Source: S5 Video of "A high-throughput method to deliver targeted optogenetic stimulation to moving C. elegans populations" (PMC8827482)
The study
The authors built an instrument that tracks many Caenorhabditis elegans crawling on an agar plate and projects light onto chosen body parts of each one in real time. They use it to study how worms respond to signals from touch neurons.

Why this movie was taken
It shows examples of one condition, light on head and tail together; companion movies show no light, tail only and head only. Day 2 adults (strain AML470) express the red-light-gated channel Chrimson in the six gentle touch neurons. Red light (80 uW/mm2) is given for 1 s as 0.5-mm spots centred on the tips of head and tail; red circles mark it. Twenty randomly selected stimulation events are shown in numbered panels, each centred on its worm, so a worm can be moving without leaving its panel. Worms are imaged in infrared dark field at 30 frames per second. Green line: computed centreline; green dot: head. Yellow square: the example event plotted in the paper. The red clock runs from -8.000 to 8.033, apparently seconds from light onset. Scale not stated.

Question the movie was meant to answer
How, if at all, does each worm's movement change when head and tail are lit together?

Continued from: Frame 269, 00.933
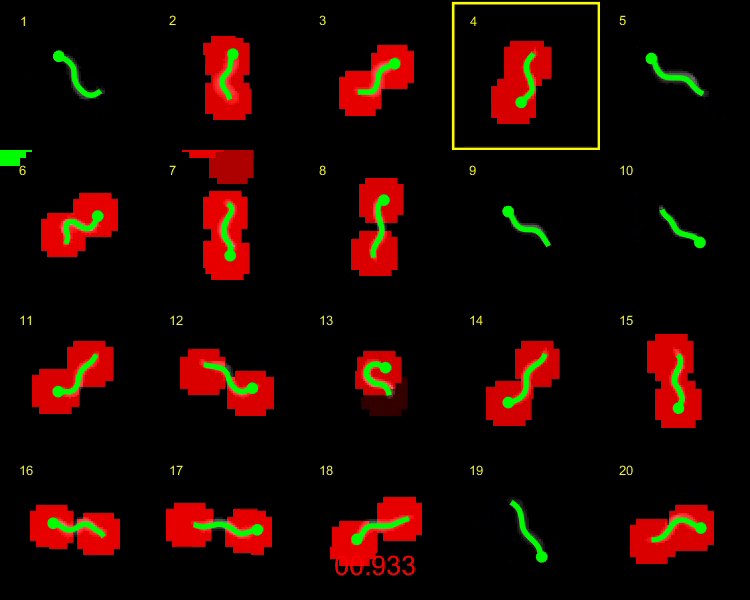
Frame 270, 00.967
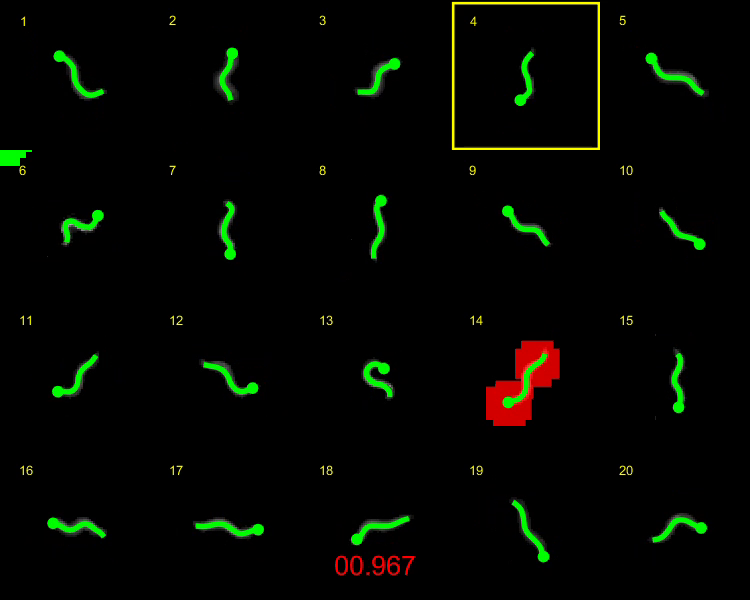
The touch neurons in nearly every worm have now lost their light input, but no posture has visibly changed in this single frame. The spots are gone from all animals except worm 14, so Chrimson is probably closing and the touch neurons repolarising in the other nineteen. Light ends within a frame or two of the same time across the worms, a stagger too small to explain their uneven responses.

Worm 4 keeps its rounded midbody bend and opposite tail bend, worms 7 and 8 hold their unwound heads, and worm 13 remains curled. Worm 14, still lit, also keeps its shape.

From here the question shifts from what the paired stimulus starts to what outlasts it. If AVA and the A-type motor neurons have already been recruited, headward bends should continue in the dark; if the opposing commands merely slowed the worms, forward waves could return. This frame cannot separate those outcomes.

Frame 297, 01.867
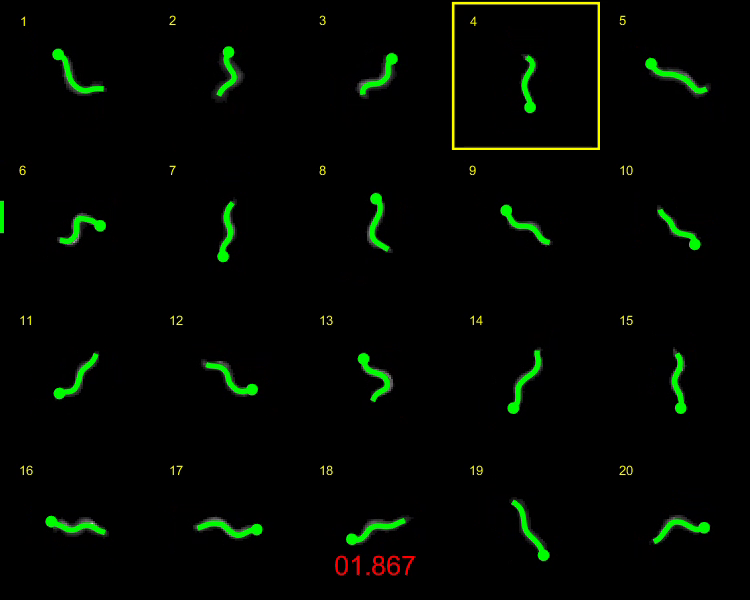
The anterior, reversal command has won in a large subset of worms, and it outlasts the light. Bends travel headward clearly in worms 2, 3, 4, 7, 8 and 14: in worm 4 the bend behind midbody reaches the anterior body while an opposite one fills in behind it, and worm 8 starts a new tail bend that deepens and moves up the body. Half an undulation takes worm 8 0.9 s, well under its 1.4 s or more when crawling forward, so it backs faster than it advanced. Probably AVA and A-type motor neurons sustain backing after Chrimson closes. Worm 14 slowed during the light and turned round only as it ended, so commitment can come late. Worm 3 was already backing before onset.

Other reversals are brief. Worm 1 had moved its bends about half a body headward by 1.2 s, then froze, and worms 5, 9 and 11 complete much smaller backward shifts and then hold still.

Worm 13 uncurls as its tail bend moves to midbody, so it backs out of its turn, perhaps because strong anterior input overcomes the turning gate. Worm 6 resumes headward waves, but had a prior reversal.

Worms 15, 16 and 19 hardly move, suggesting pausing, perhaps from balanced commands; worms 18 and 20 keep crawling slowly forward.

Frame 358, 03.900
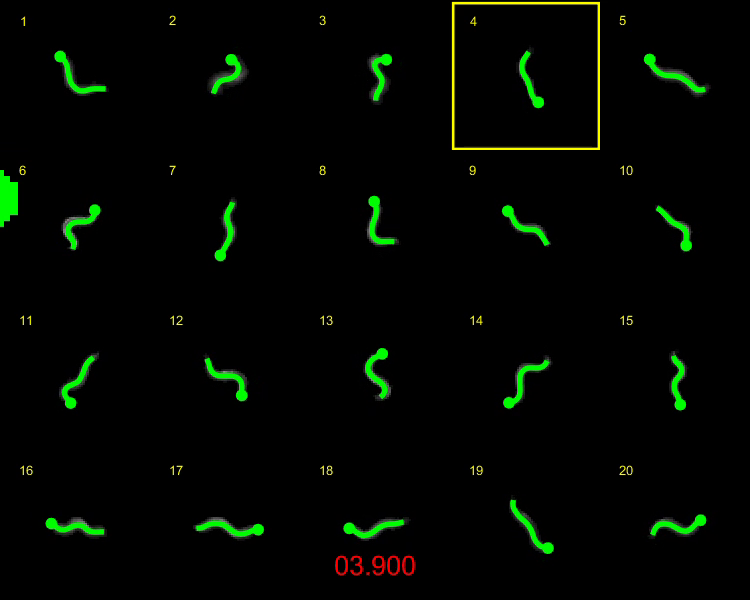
The circuits are now diverging: some keep backing up 3 s after Chrimson lost its light, while others return to forward crawling. Headward waves continue in worms 2, 3, 6, 8, 13 and 14. In worm 8 the posterior bend runs out at the head, the opposite bend follows it into the anterior body, and a third forms at the tail, about one undulation in 2 s. The touch neurons should have repolarised long ago, so persistent AVA activity probably sustains A-type output.

Worm 4 has switched back to forward: its bend near midbody now travels tailward and the old tail bend is lost, as expected if AVB and B-type motor neurons regain control. Worm 7 stops backing at about 2 s and holds its posture. Worms 11, 12 and 20 crawl forward, with new head bends displacing older ones tailward; worms 10 and 18 do so more slowly. Worm 19 leaves the pause it entered under the light and resumes forward waves. Worms 1, 5, 9, 15 and 17 barely move, so they are paused or very slow. No reversal has yet ended in an omega turn.

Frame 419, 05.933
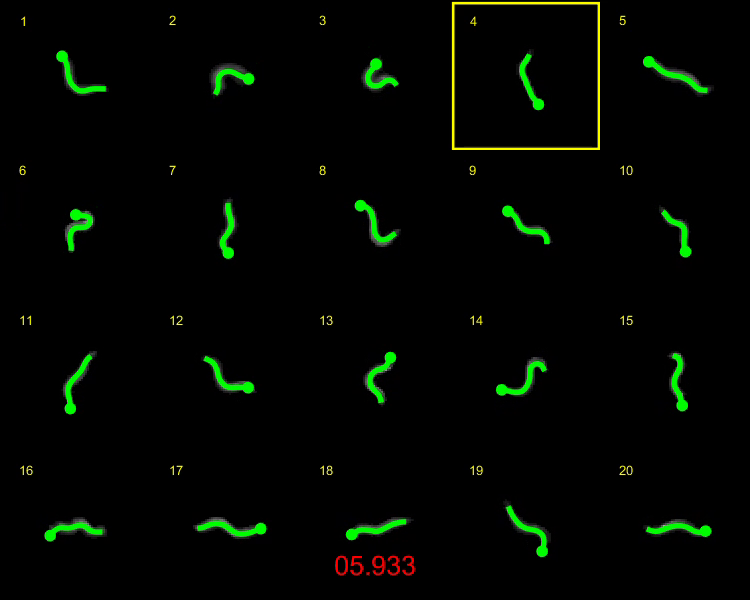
By 6 s, worm 6 is ending its reversal with a sharp, omega-like turn. Its head folds back against its anterior body at about 5.3 s, and the older bend shifts tailward, as expected when forward drive returns. From other work, SMD and RIV neurons help produce such bends. Because it was already backing before the light, this cannot be credited to the stimulus alone.

Worms 3, 8, 13 and 14 are still reversing 5 s after light-off: in worm 8 the tail bend reaches the anterior body while another forms behind it, and worm 3 bends its tail so deeply that it touches its own body at about 5.1 s. This probably reflects AVA-circuit persistence, since Chrimson should have closed long ago. Worm 15, nearly still since the light, now starts to back up: from about 4.5 s its bends run to the head as a new one grows at the tail. That is too late to credit confidently to the stimulus. Worm 2's reversal ends, its last bend reaching midbody and stalling.

Worm 7 leaves its pause with a new head bend as its midbody bend moves tailward. Worms 12, 19 and 20 continue forward, and worm 10 more slowly. Worm 4 barely advances, so its forward switch has become a pause or a very slow crawl; worms 1, 5 and 17 remain nearly still.

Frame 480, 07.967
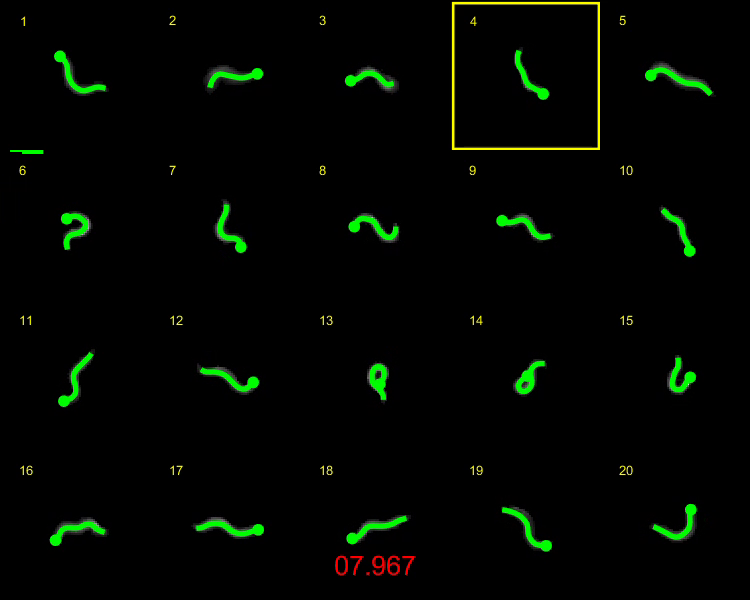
Two long reversals now end in omega turns, so the circuit is probably moving from AVA-driven backing into a sharp reorientation. Worm 14's head curls in until the body closes into a loop by about 6.9 s; worm 13 follows by 7.6 s. Both are still looped, so neither has yet left in a new direction. In other work more than half of touch-evoked reversals end this way (PMC8932558), with SMD and RIV neurons helping to contract the anterior body. Worm 13 was already turning before the light, so worm 14 is the clearer stimulus-linked sequence.

Worm 8 keeps sending bends headward 7 s after light-off. Worm 3's deep bend reaches its front and folds the anterior body on itself at about 6.5 s, then opens with the body pointing a new way, probably still backing. Worm 15 ends its late reversal by bending its anterior body into a U, too late to credit confidently to the light. Worm 6 holds its deep bend, which creeps only slightly tailward, so its turn has nearly stalled.

Elsewhere forward drive returns: worm 2 slowly sends its bends tailward again, worms 5 and 9 leave their near-stillness, worm 4 slowly makes a new head bend, and worms 7, 12, 19 and 20 keep crawling. Worms 1 and 17 stay still and worm 18 changes little.

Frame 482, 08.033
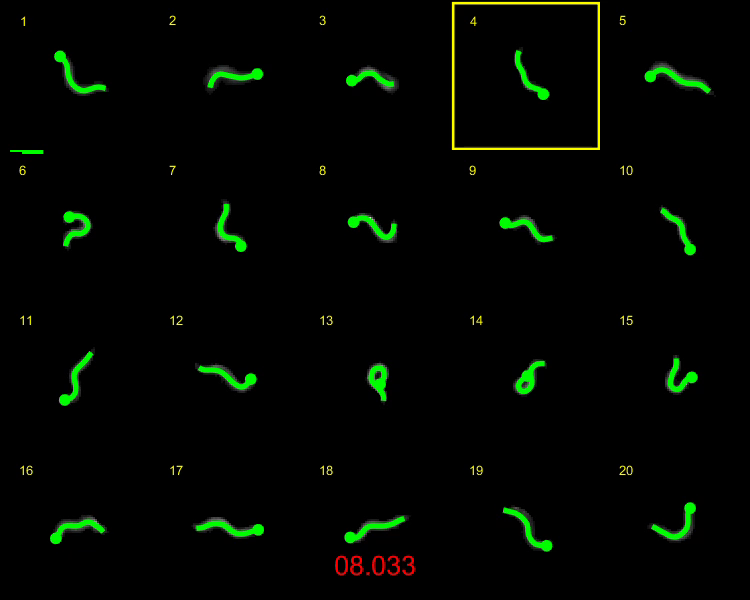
The worms do not visibly change motor state in these last 0.067 s, which is only about a thirtieth of an undulation at the faster pace. Worms 13 and 14 are still looped in their omega turns, so the movie ends before either shows a new heading. Worm 8 flattens slightly behind the head, which fits continued backing but is barely above flicker.

Taken together, lighting both ends did not cancel the two touch commands in every animal. Reversal began with the light and won clearly in worms 1, 2, 4, 7, 8 and 14, although it was brief in worm 1; worms 5, 9, 10 and 11 only stepped back slightly before pausing or crawling on. Worms 12, 15, 16, 17 and 19 slowed or paused, worms 18 and 20 kept crawling forward, and no sustained sprint appeared. The anterior touch neurons probably outweigh PLM when both are driven, with the outcome depending on each worm's prior motor state and on how far the spots spread along its neurites. Worms 3, 6 and 13 had also reversed before any light. In the no-light and tail-only companion movies no worm sends its bends headward by as much as a fifth of the body in the matching window, so the light, and its head spot in particular, probably causes most of these reversals.

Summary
Six touch neurons feed opposing commands into the crawling circuit. From other work, anterior cells favour reversal through AVD and AVA, while PLM favours forward crawling through PVC and AVB. Before light, most worms sent bends tailward and a few barely moved. Worm 13 was backing up from the start and then curled into a turn by -0.03 s, worm 6 backed up from about -5 s, and worm 3 began backing about 1 s before onset. Light from 0.00 to about 0.95 s probably depolarised both touch groups along most of the body. Forward waves ran on until about 0.25 s; by 0.5 to 0.6 s bends were moving headward in worms 1 and 2, followed by worms 4, 7, 8, 9 and 11 before the light ended and worm 14 as it ended. Several kept backing in the dark, suggesting that AVA and A-type motor neurons sustained it. Fates then diverged. Worm 1 froze by 1.3 s, worm 4 had switched forward by 3.9 s, worm 7 paused and then crawled forward, worm 8 was still backing near 8 s, and worm 14 closed into an omega turn by about 6.9 s. Others crawled or stayed nearly still.

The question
Lighting head and tail together usually stopped forward crawling and often reversed it. Within 2.5 s of onset, bends travelled headward by at least a fifth of the body in thirteen of twenty worms. Worms 3 and 6 were backing beforehand, leaving eleven: 2, 4, 7, 8 and 14 clearly, 1 briefly, 13 out of a turn, and 5, 9, 10 and 11 only slightly. Worms 12, 15, 16, 17 and 19 slowed or paused, 18 and 20 kept crawling forward, and none sprinted in a sustained way. By the same measure the no-light and tail-only companion movies show none of twenty, and the head-only movie eight. The anterior command therefore probably outweighs PLM, and adding tail light did not visibly suppress it here. Compare 0.000 with 0.600 and 0.967 for the first tail bends and head flattening; the interval to 1.867 shows headward travel, and 3.900 to 8.033 shows the divergence. Twenty events per condition, panels without net displacement and possible head-tail errors prevent a firm rate or a test of a modest PLM effect.

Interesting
1. Worm 8 kept sending bends headward for about 7 s after its light ended, at nearly twice its forward pace. The reversal state may sustain itself once AVA is recruited. The persistence is clear but its cause is a guess; calcium imaging of ALM and AVA together would show which stays active.

2. Worm 13 was curled when lit, then uncurled with bends running headward. Turning is known to reduce touch-evoked reversal upstream of AVA, whereas driving AVA directly can abort a turn (PMC10617738), so strong anterior input may overcome that gate. Confidence is low: this is one animal, its head spot covered most of its body while its tail spot looked much dimmer, and it had been backing before it curled. Triggering matched and sham light on turn onset would test this.

3. Worm 1, almost still before light, carried its bends about half a body headward by 1.2 s and then held nearly that posture until 8.03 s. Worm 17 crawled slowly forward before light and froze within about 2 s of onset. A touch signal may therefore be able to leave the crawling circuit arrested, not only reversed. Confidence is high for the stillness and low for the cause; comparing the duration of pauses across many lit and sham events would test it.

